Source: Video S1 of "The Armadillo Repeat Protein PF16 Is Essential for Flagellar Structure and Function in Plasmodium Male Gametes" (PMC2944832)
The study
The authors delete the gene for PF16, an Armadillo-repeat protein of the flagellar axoneme, in the mouse malaria parasite Plasmodium berghei, and examine the male gametes, the only stage of this parasite with a flagellum. A male gamete is long and thin and consists almost entirely of flagellum.

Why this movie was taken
It is the wild-type reference for a matching movie of the knockout. Infected mouse blood was put in exflagellation medium with xanthurenic acid, spun down 15 minutes after activation, and the supernatant containing male gametes was mounted on a slide. Single panel, transmitted light (the methods say phase contrast), no fluorescent marker. The printed clock runs from 0 to 9.773 s over 56 frames, about 0.18 s apart; the methods instead state 5-second videos at 16 images per second, so the true rate is unsure. A scale bar is drawn, but its length is not given.

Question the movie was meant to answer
How does the flagellum of a wild-type male gamete move, in its beating and in its travel across the field?

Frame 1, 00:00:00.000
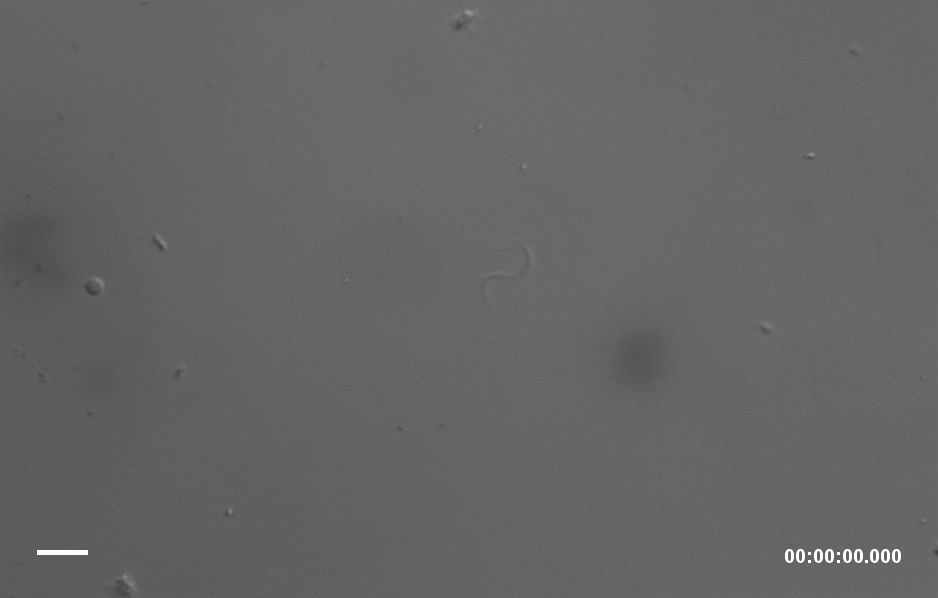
The system is a single free male gamete of *Plasmodium berghei*, a cell that is little more than a beating flagellum and must swim to find and fertilise a female gamete. Its membrane encloses an axoneme and a slender condensed nucleus, with no sperm-like head or midpiece. From other work, xanthurenic acid helps trigger the male gametocyte to replicate its DNA three times, assemble axonemes in its cytoplasm and release up to eight gametes within about 15 minutes. In a 9+2 axoneme, dyneins powered by ATP slide the outer doublets past one another. Anchoring turns sliding into bending, and the central pair and radial spokes help coordinate which dyneins act. PF16 is a central-pair protein in *Chlamydomonas*, where its loss paralyses flagella. This wild-type gamete shows the beat against which the knockout will be judged.

At time zero the gamete, near mid-field, is already detached from any parent cell and holds an S-shaped curve of two opposite bends. Such bends suggest dynein activity is uneven along the axoneme, as in a wave caught mid-cycle, but one frame cannot separate this from a resting curve. The faint ends probably taper or leave the focal plane, so neither the leading end nor the swimming direction can yet be assigned.

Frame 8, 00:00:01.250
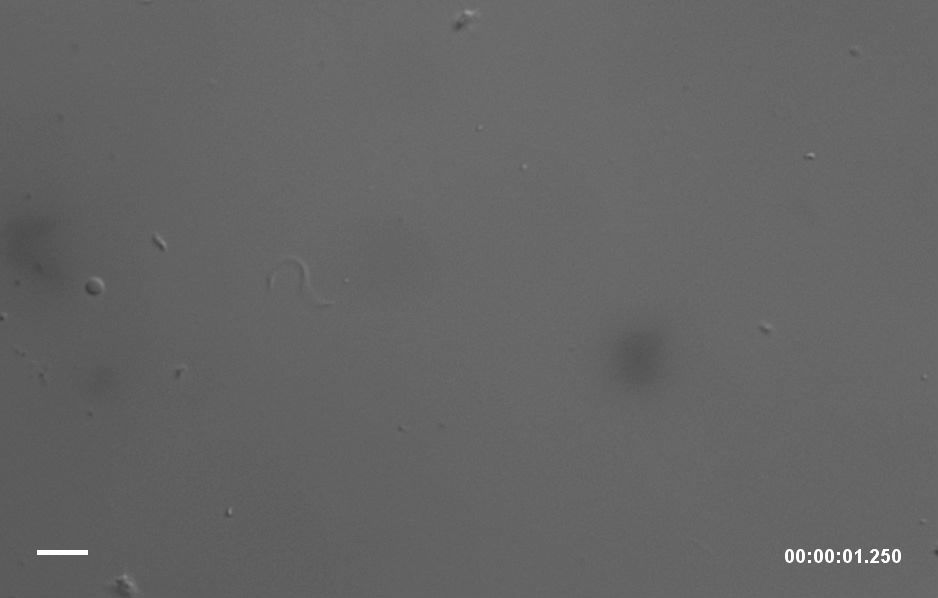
The gamete swims by reshaping its whole axoneme, which rules out the resting curve left open at time zero. It first keeps almost the same S while shifting about half a scale bar downward, then passes through another S, a shallower wave, U-shaped bends and a final S. Viscosity stops a cell this small from coasting, so a shape that moves yet looks unchanged probably hides at least one whole beat. The gamete moves about four scale bars toward the left edge, roughly 1.6 times its traced length of 2.5 bars. Particles nearby stay put, but they may be stuck to the glass, so the vigorous reshaping is the better evidence that the cell propels itself.

Progress is uneven: little leftward at first, fastest in the middle, then slower but continuing. The left-facing end leads, though whether this is the basal-body end cannot be seen. A travelling bend pushing against viscous medium would explain the thrust, but sampling every 0.18 s is too coarse to follow one bend, so wave direction and beat frequency stay unknown. The doubtful clock makes absolute speed equally uncertain.

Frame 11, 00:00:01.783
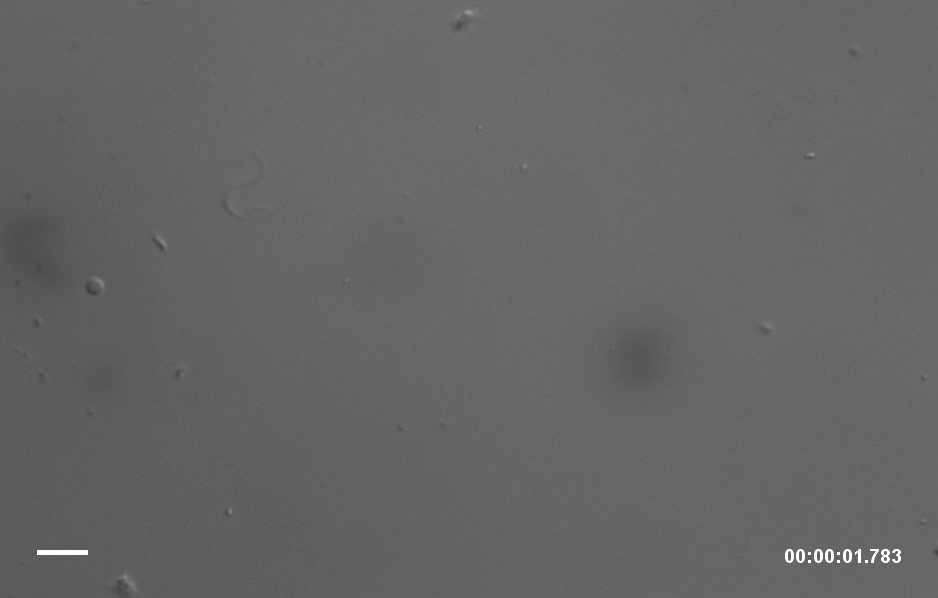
The gamete keeps swimming but steers, its path curving from leftward to mostly toward the top of the field. It covers about two scale bars, roughly four-fifths of its length, at a pace similar to before, so the earlier slowing was no lasting loss of power. One small particle moves near the left edge, but rightward, so flow does not explain the gamete's travel.

The bends now follow a readable order. An arch near the leading end at first lies in the rear half next, then near the trailing end, while an opposite bend fills the front; that bend then sits mid-body behind another new one. Bends passing from front to rear would push the cell forward, as seen, though beats missed between samples could mimic this order. The turn probably reflects unequal bends on the two sides or rolling of the cell. Much of the patchy faintness follows the direction in which each stretch of body points, because the image is shaded from one side, so it need not mean that the beat leaves the focal plane.

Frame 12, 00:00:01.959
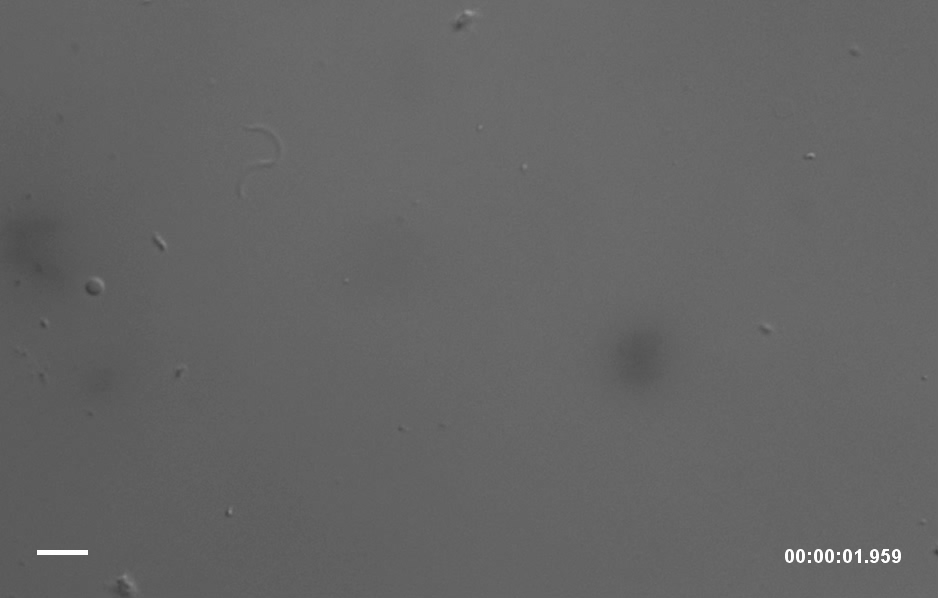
The gamete keeps swimming, and the new shape supports bends passing from front to rear. The bend at its leading end has grown into a broad arch filling the front half. The opposite bend, previously mid-body, is now smaller and near the trailing end, and the small arch behind it is gone, as if it had run off the tip. This fits dynein-driven sliding that builds a bend at the front and hands it down the doublets, while the opposing side takes over behind it. One step of 0.18 s could still hide a whole extra beat.

The leading end advances about 0.6 scale bar toward the top of the field, a pace close to the last interval, so propulsion is sustained. The particle near the left edge again shifts only slightly, and rightward, so drift cannot explain the advance. Nearly the whole body is now sharp, probably because the beat or the cell has rolled or tilted back into the focal plane.

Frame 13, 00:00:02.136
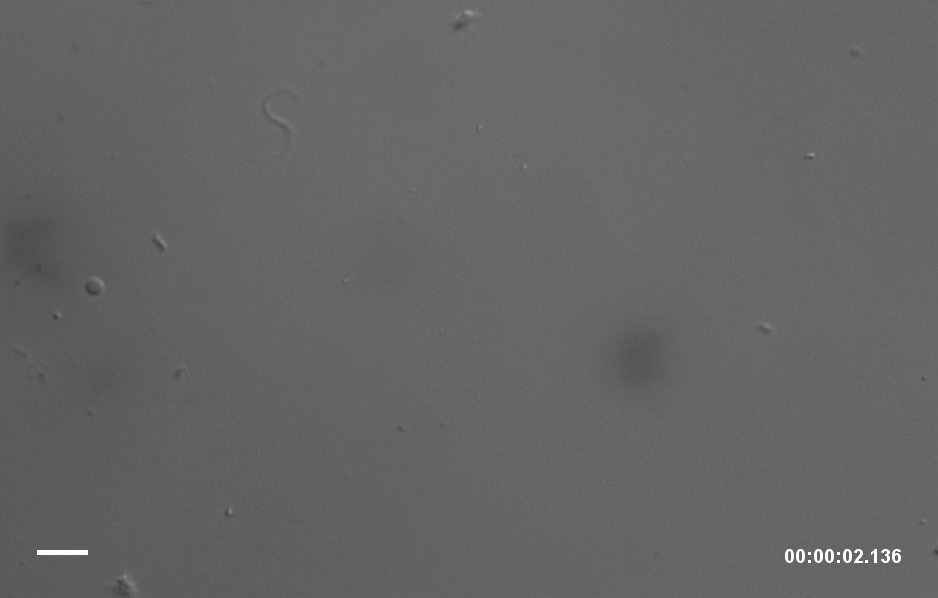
The gamete's axoneme has swapped bend direction along its length, as expected if dynein activity alternates between opposite sides of the doublets. The front now arches to the left, where it arched to the right before. The smaller rear bend now bulges right, as if the earlier front arch had travelled back and a new opposing bend had formed ahead of it. The near mirror image would fit half a beat per step, or one and a half or more. A half-turn roll of the cell could also give this shape.

The body advances almost one scale bar, mainly toward the top and slightly right. The front end swings further, so part of its movement is the sideways sweep of the beat. The drifting particle near the left edge moves right and slightly upward, but only about a third as far, so weak flow might add to the travel without accounting for it. Both ends look fainter than the middle, which fits a body thickest near mid-length and tapering toward its tips.

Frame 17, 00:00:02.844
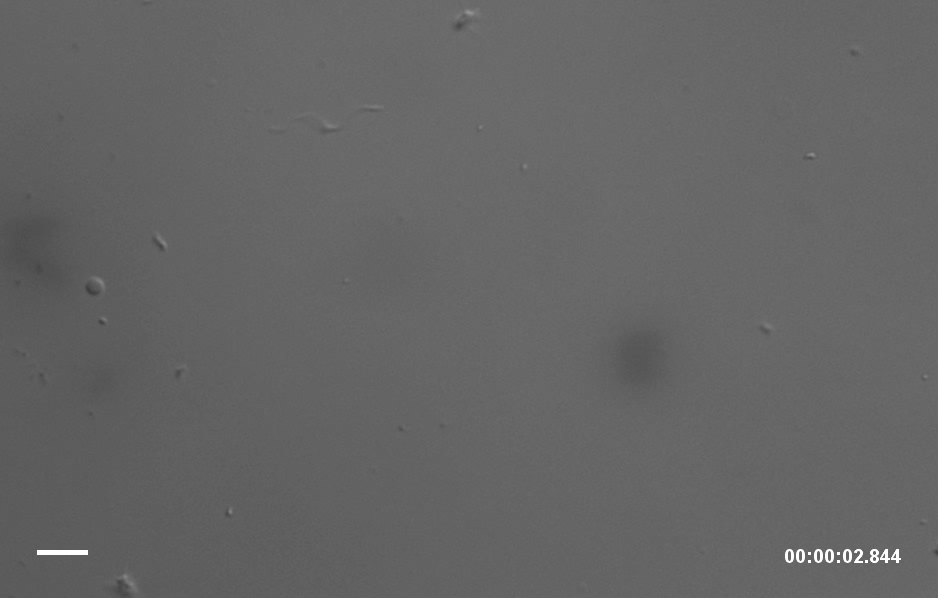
The gamete turns about a quarter-circle, from heading toward the top of the field to heading right, while its bends still seem to pass rearward. A downward bend first sits mid-body, then nearer the trailing end; an upward arch forms ahead of it and follows it back. Missed beats could still mimic this order.

By the end the axoneme has flattened its bends and spans 2.3 scale bars from tip to tip, nearly its usual traced length of 2.5. Most of the body therefore lies in the plane of view: rolling the usual deep bends edge-on should make the cell look shorter, not longer. The faint gaps fall where the body runs along the diagonal that this side-shaded image shows poorly. Dyneins have probably produced shallower bends for a moment, although some out-of-plane bending cannot be excluded.

Net travel nearly stops. After a first shift toward the top, the tail tip stays within about a quarter of a bar while the drifting particle moves right by nearly a whole bar, and much of the leading end's reach comes from the body straightening. The rear is probably caught on the glass, which would let the beat swing the front instead of advancing the cell.

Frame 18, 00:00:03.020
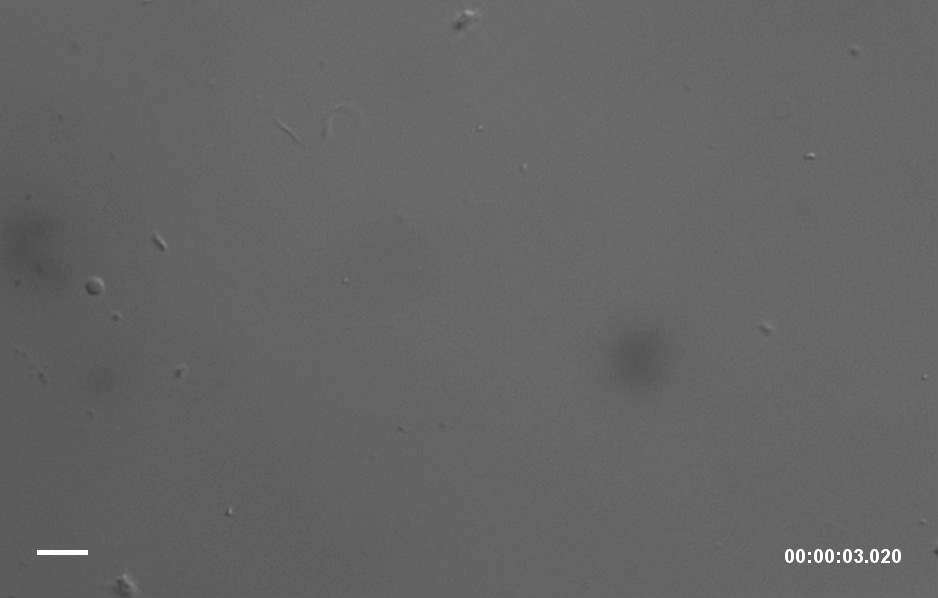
The gamete bends deeply again within one step, so the stretched shape just before did not mean its dyneins had stopped or lost power. Its front now curls into a tall, narrow arch. Behind this lies a sharp, nearly straight rear stretch, joined to the arch through a downward bend whose base is very faint, partly because it runs along the poorly shown diagonal. The shallow bends of the last moment were thus a passing phase, such as an instant in the beat when opposing bends nearly cancel or a brief pause before a new bend. If the downward bend is the one seen mid-body before, it has moved toward the rear while a new arch formed ahead of it, as in a front-to-rear wave.

The body makes little net headway: the leading end draws back by at least half a scale bar as it curls, while the tail tip stays nearly in place. The drifting particle still moves right by about a quarter scale bar, so flow is not simply carrying the gamete along, and the tail probably remains caught.

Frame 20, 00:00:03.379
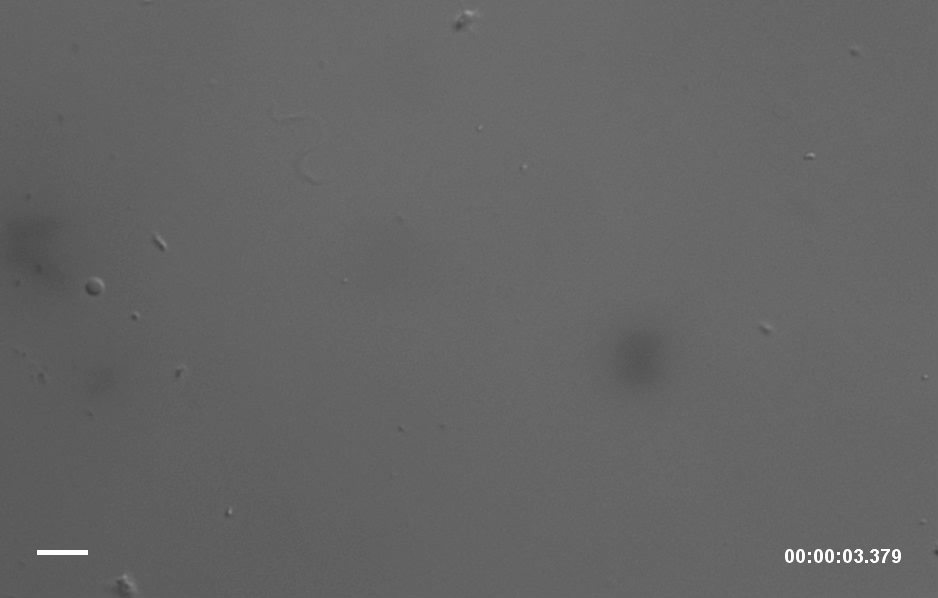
The gamete turns on the spot: its front swings from pointing right to pointing down, extending its earlier turn, while bends again appear to pass rearward. The tall front arch reappears mid-body, then farther back, and a new opposite bend forms ahead of it and widens into a C. The downward bend that joined the arch to the rear moves toward the trailing end and flattens out. This order over three consecutive moments fits dyneins on opposite sides of the axoneme taking over in turn, though missed beats remain possible.

Nearly all the leading end's shift, about one scale bar, comes in the first step, while the tail tip hardly moves. A second small particle drifts past the tail at this moment and makes it look hooked. Vigorous bending thus yields reorientation rather than forward travel, as expected if the rear is held on the glass and the beat swings the free front; unequal bends could add to the turn. The drifting particles move right by about a third of a scale bar, so flow does not explain the turn. The body, its middle above all, is faint whatever way it points, so part of it probably lies out of focus.

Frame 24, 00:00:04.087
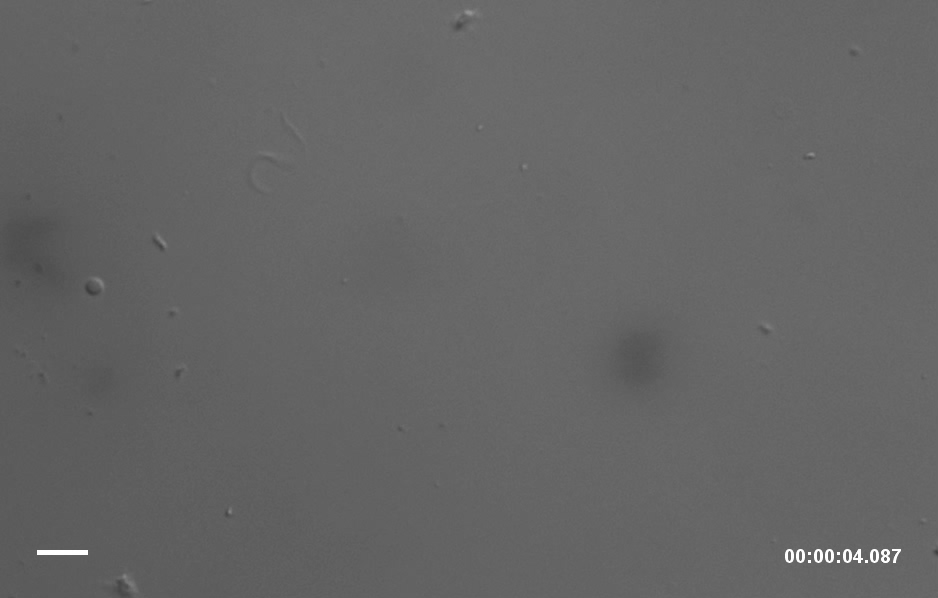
The gamete keeps beating and turning without travelling far. Its front swings from pointing right, to down, to left, and then curls down again, ending about 1.1 scale bars left of where it began, while the trailing end shifts only about a quarter of a bar. The drifting particle moves right by about three-quarters of a bar, so flow cannot explain this leftward swing. A free cell would be carried along by that flow, yet the tail has kept its place for well over a second, so the rear is probably held on the glass; unequal bends may add to the rotation but would not fix the tail in place.

Bends again appear to pass rearward. The left-bulging front curve moves back as a right-bulging bend forms ahead of it; that one then shifts to mid-body, and a new left-bulging C follows. The last shape closely resembles the first, suggesting a repeating cycle of dynein activity switching sides. The apparent cycle lasts about 0.7 s by the printed clock. In other work, free male gametes show a fast beat of about five and a slow beat of about one per second (PMC4150949), so this could be a slow beat seen directly or a faster one with beats missed between samples.

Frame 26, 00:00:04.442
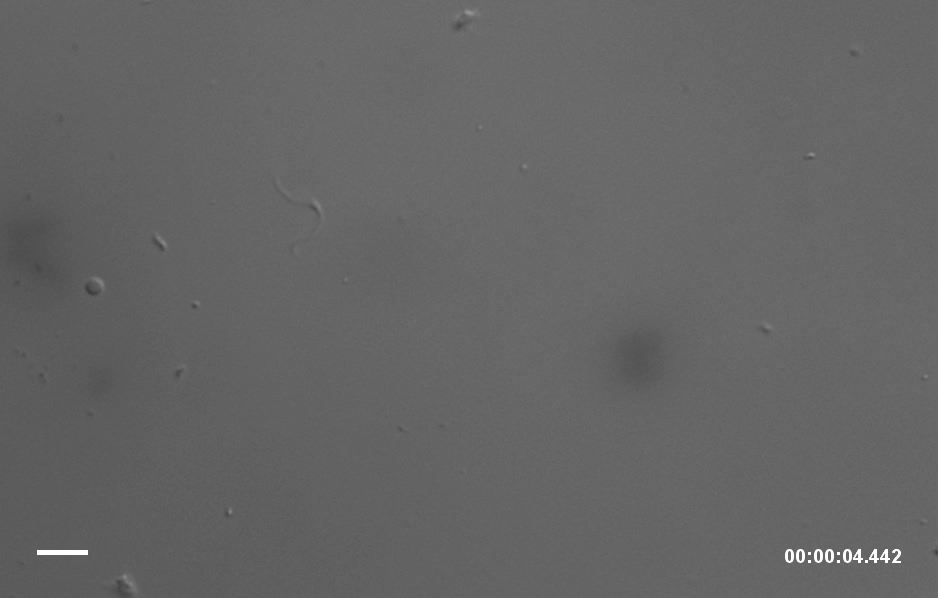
The gamete regains forward travel, now swimming toward the bottom of the field, so its earlier turning in place was no loss of power. In the first step the tail tip still hardly moves while the front extends; in the second it advances more than a whole scale bar. This sudden release suggests that the rear had been caught on the glass for nearly two seconds and has just come free. Overall both ends shift by about 1.3 scale bars, at nearly the pace of the gamete's earlier fast swimming. The drifting particle moves only about half a bar, rightward and slightly upward, so flow cannot explain this travel.

Bends again appear to pass rearward: the left-bulging front curve lies mid-body next, then as a shallow bend near the trailing end, while a right-bulging bend forms ahead of it and broadens. In the first step the left bend barely shifts relative to the slide as the front extends past it. With the tail still held, this could be the bend moving back along the body, though missed beats could still mimic it. Dyneins on opposite sides are probably still switching in turn, and the beat now yields thrust instead of rotation because the cell is free.

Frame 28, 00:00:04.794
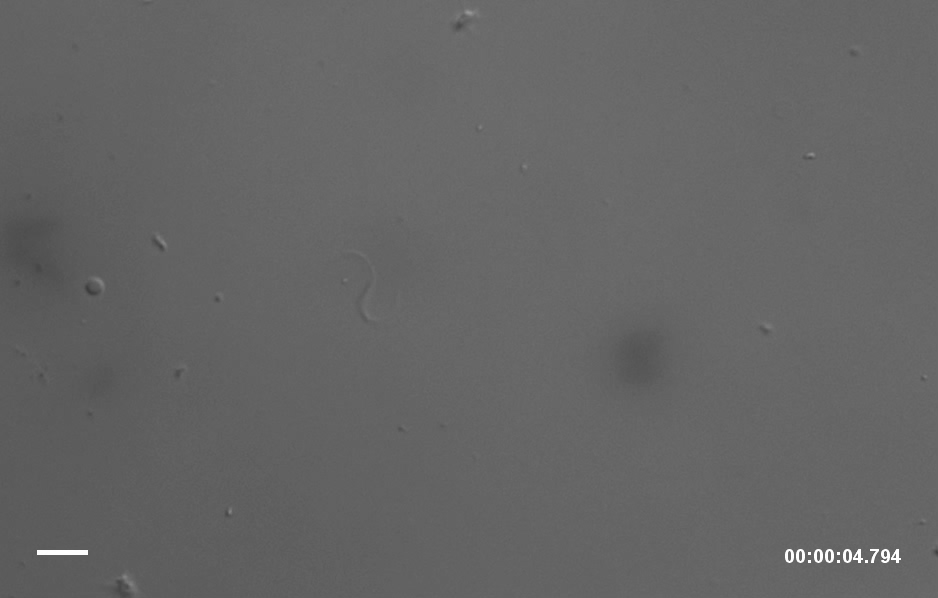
The gamete swims freely throughout this interval, diagonally toward the lower right, so the steering phase has given way to sustained thrust. Both ends advance about two scale bars, roughly four-fifths of the body, and over half as much again as in the previous interval of equal duration. The gain probably reflects freedom of the rear rather than a stronger beat, since the pace per step is close to that of the step in which the tail first advanced. The drifting particle moves about half a bar, right and slightly upward, so flow may add to the rightward part but not to the downward travel.

In the first step, the right-bulging front curve comes to lie in the rear half as a left-bulging bend appears ahead of it, again consistent with front-to-rear waves. In the second, the axoneme keeps nearly the same S-shape, with a faint front stretch now sweeping upward, while advancing almost another bar. Viscosity leaves no room for coasting, so a fixed shape would gain no ground; dyneins probably completed at least one unseen beat. This supports a beat faster than the 0.7 s apparent cycle and weakens step-by-step tracking of individual bends.

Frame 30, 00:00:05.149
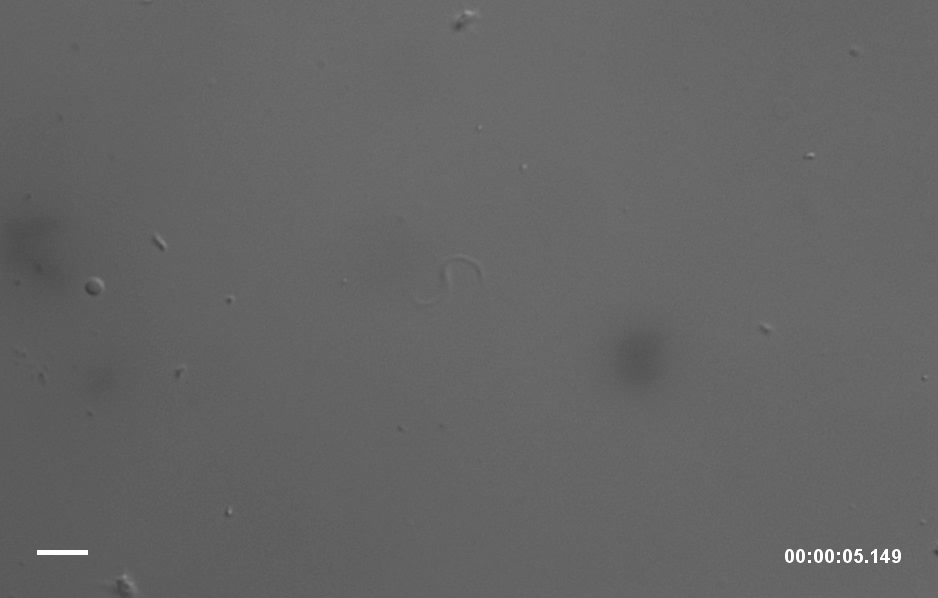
The gamete keeps swimming strongly but swings its course from diagonally down to almost directly right. Both ends advance about 1.6 scale bars in total, somewhat less than in the last interval, so most of the thrust is maintained. The leading end covers more of its distance in the first step, while the rear advances more evenly. The drifting particle moves only about a quarter bar, so flow adds little.

The bend order still suggests front-to-rear waves: the front curve becomes a deep U in the rear half, then a shallower bend near the trailing end, while an opposite arch forms ahead and broadens. Yet the U and the arch also move forward relative to the slide. A rearward wave pushing on viscous medium should slip back as the cell goes forward, so these are probably successive bends from unseen beats. The turn probably reflects unequal bends as dyneins switch sides, or a roll of the cell.

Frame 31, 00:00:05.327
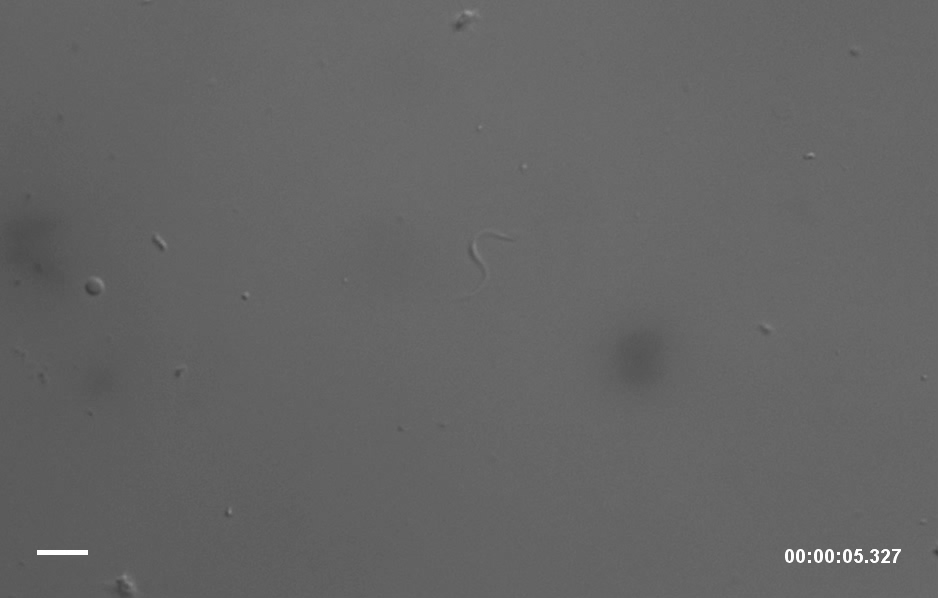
The gamete keeps propelling itself and bends its course further, from right toward the upper right. Its leading end advances about 1.2 scale bars, partly by swinging from pointing down to pointing right, while the trailing end follows by about 0.9 bar, mostly rightward. The drifting particle moves right by about a quarter of a bar, so flow could add to the rightward travel but explains little of the upward swing.

The axoneme keeps the same order of bends: the front still turns one way, the rear the other. The front arch has opened, while the rear bend has deepened and sits closer to mid-body. Followed as single bends, they do not shift rearward here, so this step does not support the front-to-rear reading. More probably, unseen beats brought the axoneme back to a similar phase, with dyneins making bends of unequal size that steer the cell. The middle looks crisper mainly because it now runs along the diagonal that this side-shaded image shows best, so no roll or tilt needs to be invoked.

